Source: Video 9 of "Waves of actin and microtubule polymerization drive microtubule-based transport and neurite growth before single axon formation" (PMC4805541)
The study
The authors culture hippocampal neurons from embryonic day 18 rats and film them as they develop from a multi-polar state, with several competing neurites, to a polarized state, with one axon and several dendrites. They study actin waves, growth-cone-like structures that can travel along neurites, and how these relate to microtubules, transport and neurite growth.

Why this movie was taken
Most of the study concerns neurons before an axon is specified; this movie films a neuron the authors class as already polarized, at day 2 in culture (DIV2), under CO2 in standard Neurobasal culture medium, with no drug treatment stated. The neuron expresses Lyn-mCherry, a membrane marker (not an actin probe), shown in greyscale. Single panel; other bright cells or objects are in the field, and no label marks the neuron of interest or its axon. One frame every 5 min, with a printed clock from 0 to 715 min. Scale bar 50 µm.

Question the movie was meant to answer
In a neuron that has already polarized, are travelling wave-like structures present or absent along its processes, and what happens to the length of those processes over time?

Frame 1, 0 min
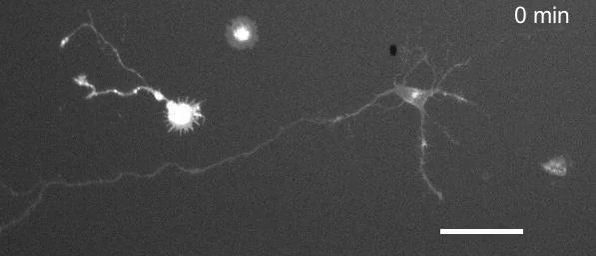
This is a young hippocampal neuron that has apparently already broken symmetry. The dim cell has a small soma, several short neurites (the longest about 55 µm), and one thin process that runs more than 250 µm, forks far from the soma and leaves the field. That process is very probably the axon, and its growing tips may be out of view, so its full length can't be measured here. The shorter neurites are the presumptive dendrites.

Neurites lengthen when microtubules advance behind an actin-rich growth cone and membrane is added. In unpolarized neurons, actin waves, growth-cone-like swellings, travel out along the shaft and are linked to bursts of tip growth. Lyn-mCherry is lipid-anchored to membrane, so it would reveal a wave indirectly, as a broadened, membrane-rich patch, and says nothing directly about actin. The movie asks whether such patches still travel after polarization, and whether the neurites keep growing.

Small bright thickenings sit on the longest short neurite and on the proximal axon, but one frame cannot separate waves from fixed varicosities or membrane cargo. The much brighter neighbour has a round soma fringed with filopodia-like spikes and beaded, swollen processes; it may be a strong expresser or stressed, so I would not treat it as the polarized example.

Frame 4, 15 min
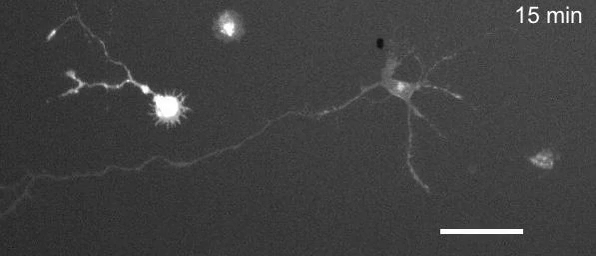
The polarized neuron is still making growth-cone-like protrusions, at the soma and probably along its presumptive dendrites. A bump appears beside the axon base at 5 min, and by 10-15 min it is a broad membrane sheet about 15 µm long. Such a sheet is probably pushed out by branched actin, although Lyn-mCherry shows only the membrane. It may be a wave starting or local soma ruffling; only onward travel along a neurite would tell.

The thickening on the longest short neurite was not a fixed varicosity: allowing for stage drift, it lies about 22, 32 and 42 µm from the soma at 0, 5 and 10 min, roughly 2 µm/min, then fades. Actin waves in cultured hippocampal neurons travel at 2-3 µm/min [PMC5741660], so it was probably a wave, though moving membrane cargo remains possible. The neurite has not measurably lengthened. A second patch moves outward along the neurite on the far side of the soma. A small widening also appears at the base of the thin neurite beside the longest one, perhaps a new wave.

The visible axon keeps its course, but a faint side process begins to emerge from it near the fork at 10-15 min.

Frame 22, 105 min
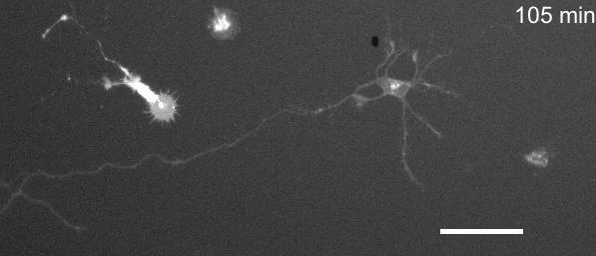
The polarized neuron sends out growth-cone-like waves, and one of them leads real outgrowth. The sheet beside the axon base was a wave, not soma ruffling: it travels up a thin neurite about 20 µm long, passes its end near 35 min and draws out a new process that reaches about 45 µm from the soma by 70 min, at roughly 0.5-0.7 µm/min. Its tip swelling then drains back, leaving a dim strand by 105 min, so the gain is poorly held. A second patch follows from the same corner, and from 85 min another re-extends a short stub on the opposite side of the soma.

The widening near the soma crawls to its neurite's tip at only about 0.3 µm/min, with little net lengthening, while the longest presumptive dendrite carries no wave after 15 min. By 95-105 min a patch leaves the soma along a thin neurite that joins the proximal axon about 20 µm out.

Near the distal fork the side process grows with a small spread tip but no visible travelling patch, reaching about 45 µm by 85-100 min, roughly 0.5 µm/min. It is probably an axon branch, so growth here does not need a wave, though it could belong to a crossing process.

The bright neighbour abruptly shifts its soma contents into its main process between 75 and 90 min, leaving a spiky, dimmer membrane disc. This may be soma translocation or stress.

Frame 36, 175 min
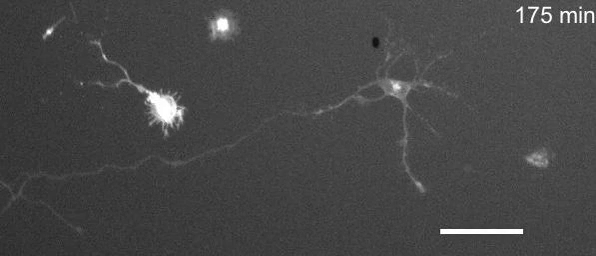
The polarized neuron keeps launching waves, which now clearly reach the tips of several processes. The patch on the thin neurite slides onto the shaft shared with the proximal axon by 110 min, moves outward at about 1 µm/min and stalls by 130 min, some 50 µm from the soma. At 135-150 min its tip splays away from the axon's line, so it is probably stopping at the end of a neurite that lies against the axon. No patch crosses the distal axon, and a new one forms on the same thin neurite by 175 min. The wave on the re-extending stub carries it to about 30 µm by 130-140 min, then fades.

The longest presumptive dendrite becomes active again, with two waves starting near 130 and 145 min, each moving at about 2 µm/min. Its bright tip pulls back about 9 µm as the first arrives near 150 min, then re-extends to its old length with a swollen end. Such retraction and regrowth at wave arrival is known from other young hippocampal neurons [PMC5741660]; here too the net gain is nearly zero, perhaps because microtubules fail to consolidate it.

The bright neighbour's contents return to its spiky disc, so that shift was reversible, but its long process comes apart by about 150 min, which points to stress.

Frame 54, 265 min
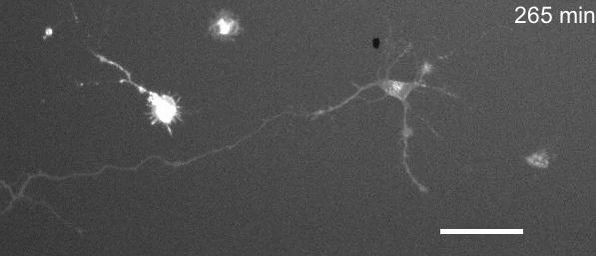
The polarized neuron still launches waves, but its visible neurites gain little length, so waves alone do not produce lasting growth here. The longest presumptive dendrite receives several in succession: patches leave its base near 185 and 205 min and again after 250 min, each moving outward at roughly 2 µm/min, while one from about 240 min stalls some 25 µm out. Its tip reaches about 62 µm near 210 min, then settles back to about 58 µm, a brief gain of a few micrometres. A spiky, growth-cone-like patch also builds on a short neurite on the opposite side of the soma by 250 min.

Beside the proximal axon, further patches at about 180-200 and 215-235 min move at about 1 µm/min and stop about 50 µm out, as the earlier one did. At 255-260 min the tip again diverges slightly from the axon, which favours the end of a neurite lying along it. No patch crosses the distal axon, and the branch near its fork holds its length of about 44 µm.

The bright neighbour's two branches pull back together between 220 and 235 min, probably by lost adhesion under tension. One leaves membrane fragments and stays short; the other partly re-extends.

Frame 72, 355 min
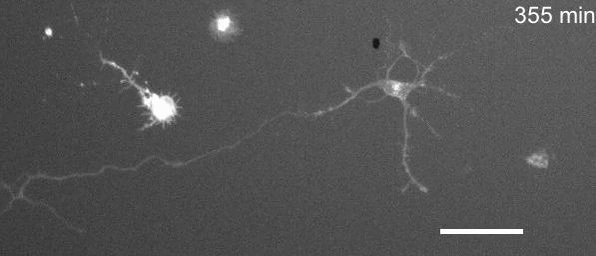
The polarized neuron keeps launching waves, and one regrows a lost process. A short stub beside the soma, the remnant of the arm that a wave had extended earlier, swells from about 305 min and advances at roughly 0.5 µm/min after 320 min, while a smaller patch climbs the neurite facing it. The two meet near 340 min and close a loop. This is local regrowth along a former course rather than a new process.

The spiky patch seen at 265 min reaches near its neurite's tip at about 1 µm/min by 280 min. The tip stretches thinly to about 40 µm by 310 min, then withdraws. On the longest presumptive dendrite, waves follow one another about every 20-35 min at roughly 2 µm/min. A small side spike appears near its end at 330 min, just after one wave arrives, retracts, and re-forms as the next reaches it at 350 min; by 355 min it is about 8 µm long, with no gain in main length. Wave arrival probably promoted branching.

Other thickenings beside the proximal axon stop near 50 µm. The distal axon is no longer unchanged: its shaft thickens at the fork, and the thickened zone spreads 25-30 µm toward the soma, opposite to the waves.

The bright neighbour's process loses its bends, sprouts side branches and shortens, suggesting renewed tension.

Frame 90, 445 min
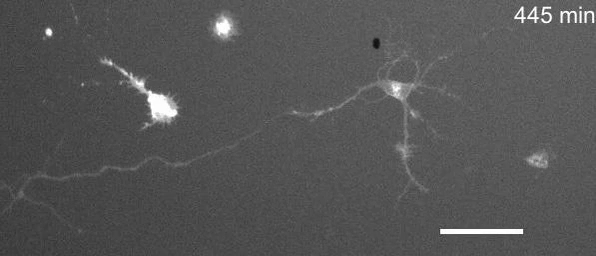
The polarized neuron now turns some wave arrivals into local growth. The longest presumptive dendrite receives two waves, from about 360 and 380 min, each moving at about 2 µm/min and reaching the fork region by 380 and 400 min. After the second, the side branch lengthens from about 10 to 25 µm by 420-425 min, before thinning and partly withdrawing by 445 min, while the main tip stays put. The wave probably fed protrusion into one branch, but microtubules may not have consolidated it. Another spiky patch is mid-shaft at 445 min. On the loop above the soma, patches climb both arms and meet near its top by 415 min without adding length.

Beside the proximal axon, patches again travel at 1-2 µm/min, but from 415 min the swollen end lies about 64 µm out instead of 50. The neurite lying along the axon has apparently extended, although a wave running further along the axon itself remains possible.

On the distal axon a broad thickening moves toward the soma by roughly 40 µm, at about 0.5 µm/min. Its direction is opposite to the waves, so it may be membrane or cytoplasm being redistributed. A thin process appears near the fork by about 420 min and reaches 15-20 µm by 445 min, either a branch or another cell's process.

The bright neighbour's tip swells and extends, then pulls back.

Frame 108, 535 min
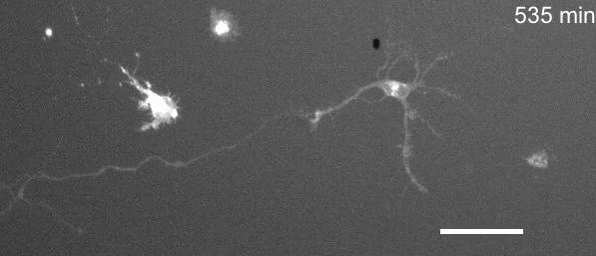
The polarized neuron keeps sending waves into its presumptive dendrites, but earlier gains are mostly lost. On the longest dendrite, a wave swells the main tip at 455-460 min while the side branch thins to a faint strand, so its growth was probably not consolidated by microtubules. The next wave is slower, about 0.7 µm/min from 460 to 505 min, and the main tip stays in place. A patch also travels out along a neurite on the far side of the soma and opens at its tip by 520 min, with little added length.

Beside the proximal axon the extended end first retreats. One wave then moves at about 1.5 µm/min and reaches about 60 µm by 505 min; a second, spiky one runs from 515 to 535 min and halts near 50 µm, where its front turns off to the side of the axon. The end of this neurite therefore fluctuates rather than growing steadily.

The distal axon's thickening reaches its point nearest the soma by about 490-520 min, still well beyond the patches beside the proximal axon. The thin process near the fork stays about 20-25 µm long.

The bright neighbour's main process shortens by roughly 10 µm as a fan-like protrusion opens and closes elsewhere on its soma.

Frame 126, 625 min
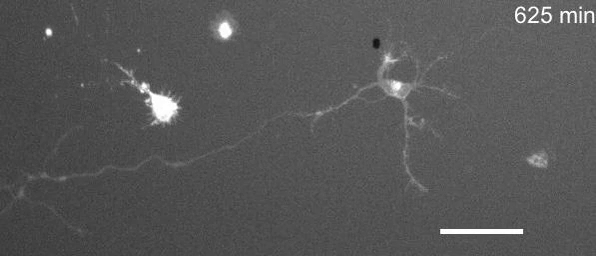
The polarized neuron keeps launching waves, still mostly into its presumptive dendrites. A patch crosses the looped neurite above the soma from 540-550 min, another follows, and by 580-595 min its tip stretches out thinly. Another moves along a neurite on the far side at about 0.8 µm/min, with no clear gain in length. By 610 min a larger patch starts at the base of the looped neurite's partner, and the shaft behind it is thicker by 625 min, perhaps from membrane or cytoplasm delivered with the wave. Waves reach the end of the longest dendrite near 560 and 595 min without advancing its tip, and a later patch near its base turns into the thin neurite beside it.

Beside the proximal axon, the front that had turned aside grows away from the axon as a side branch about 15 µm long by 560 min, then thins and partly withdraws. This again suggests a neurite tip beside the axon, though a collateral of the axon is possible.

On the distal axon the thickening now reverses and moves about 50 µm outward, at roughly 0.6 µm/min, settling near the fork by 620-625 min. It may be a wave or shuttled membrane and cytoplasm. The thin process near the fork lengthens from about 23 to 38 µm over the same period.

The bright neighbour sprouts thin branches, then withdraws most and rounds up.

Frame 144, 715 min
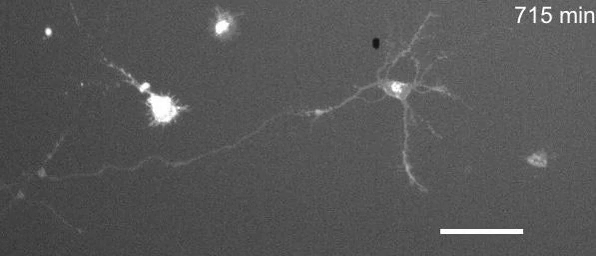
The polarized neuron turns a wave into its longest wave-led process of the movie, though an outgrowth in the first 70 min came close. The large patch above the soma fans out by 640 min, then veers onto a new course. It leads a process from roughly 15 to 50 µm by 700 min, speeding up from about 0.4 to 0.7 µm/min or more. The shaft behind is thick at first, then thins as the swollen tip tapers, with only slight withdrawal by 715 min. Microtubules probably followed the wave, but lasting consolidation is untested.

Other waves add no length: patches enter the far-side neurite, and the longest dendrite, quiet since about 600 min, starts a new wave near 700 min that is still on its way to the tip at 715 min. Beside the proximal axon the endpoint still lies near 50 µm.

The distal axon's thickening, or a second one, moves toward the soma until 660 min and back out to the fork by 685 min. Membrane-rich beads then spread into the base of the thin process there, which had reached about 50 µm with a forked tip by 640 min and shortens to about 30 µm by 700 min, probably by lost adhesion under tension. The short stretch of axon between the two swellings at the fork becomes much dimmer.

The bright neighbour extends and withdraws a side process.

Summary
This neuron is apparently already polarized, with one process over 250 µm long, very probably the axon, and several short presumptive dendrites. It keeps producing growth-cone-like waves for the whole 715 min. Membrane-rich patches form at or near the soma and travel outward, from about 0.3 µm/min on thin neurites to about 2 µm/min on the longest presumptive dendrite, close to the published pace of 2-3 µm/min [PMC5741660]. Branched actin probably drives them, but Lyn-mCherry shows only membrane.

Most arrivals give brief or no growth. The longest dendrite receives many waves, often 20-50 min apart, with quiet spells at about 15-130 and 605-695 min. It retracts and re-extends near 150 min, and grows a side branch that reaches about 25 µm at 420-425 min and is only a faint strand by 460 min. Its length stays near 58 µm. Microtubules probably failed to consolidate these gains. Growth is clearest above the soma, where a wave leads a process to about 45 µm by 70 min, most of which collapses to a dim strand, and a large patch leads another from about 15 to 50 µm between 640 and 700 min. An arm beside these is extended, lost and regrown along the same course.

Near the axon's fork, growth proceeds without visible outward waves: one branch grows from nothing to about 45 µm between 10 and 100 min and holds that length to the end.

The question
The movie answers this partly. Waves are clearly present after apparent polarization, mainly in presumptive dendrites: compare patches at 105, 355 and 535 min. Their lengths mostly fluctuate without net gain; the longest is about 58 µm at 0, 355 and 715 min. This fits reports that waves need not add net length [PMC5741660] and that, after polarization, minor neurites receive more waves while the nascent axon hardly receives any [PMC13538037].

For the axon, the answer is weaker. Patches beside its proximal part usually stop 50-65 µm out. They probably ride a separate neurite, because some come from a thin neurite joining the axon about 20 µm from the soma, and the tip at times splays away from the axon. No such patch crosses the distal axon. A slow thickening there moves toward the soma from about 265 to 500 min, outward to 625 min, then both ways again, unlike the mainly outward waves. The main axon's growth cannot be measured because its tips leave the field. This is one neuron, with axon identity judged by shape alone.

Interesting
1. The most durable gain has no visible wave. The branch near the fork grows at about 0.5 µm/min and keeps about 44 µm for ten hours, while wave-led side branches fade. Axonal growth may rely on tip microtubules rather than waves, but the branch could belong to a crossing cell, or its waves could be too dim to see. Sparse two-colour labelling with an actin probe and EB3 would separate these.

2. Two waves produce far more growth than the others. The first process collapses to a strand; the last is followed by a thick shaft and has barely withdrawn by 715 min. Perhaps a larger wave brings more microtubules or membrane. The outgrowth is clear, the cause a guess. Imaging actin and tubulin together, for longer, could test whether microtubule entry predicts lasting growth.

3. The distal axon shuttles a thickening to and fro, and its fork thins late. After the thickening returns to the fork at about 685 min, beads enter the nearby thin process and the link between two fork swellings is about half as bright as at the start. Cytoplasm may be moving under tension, or crossing processes may be separating. Confidence is low. Focal stacks, a cytosolic label and laser cutting could test this.

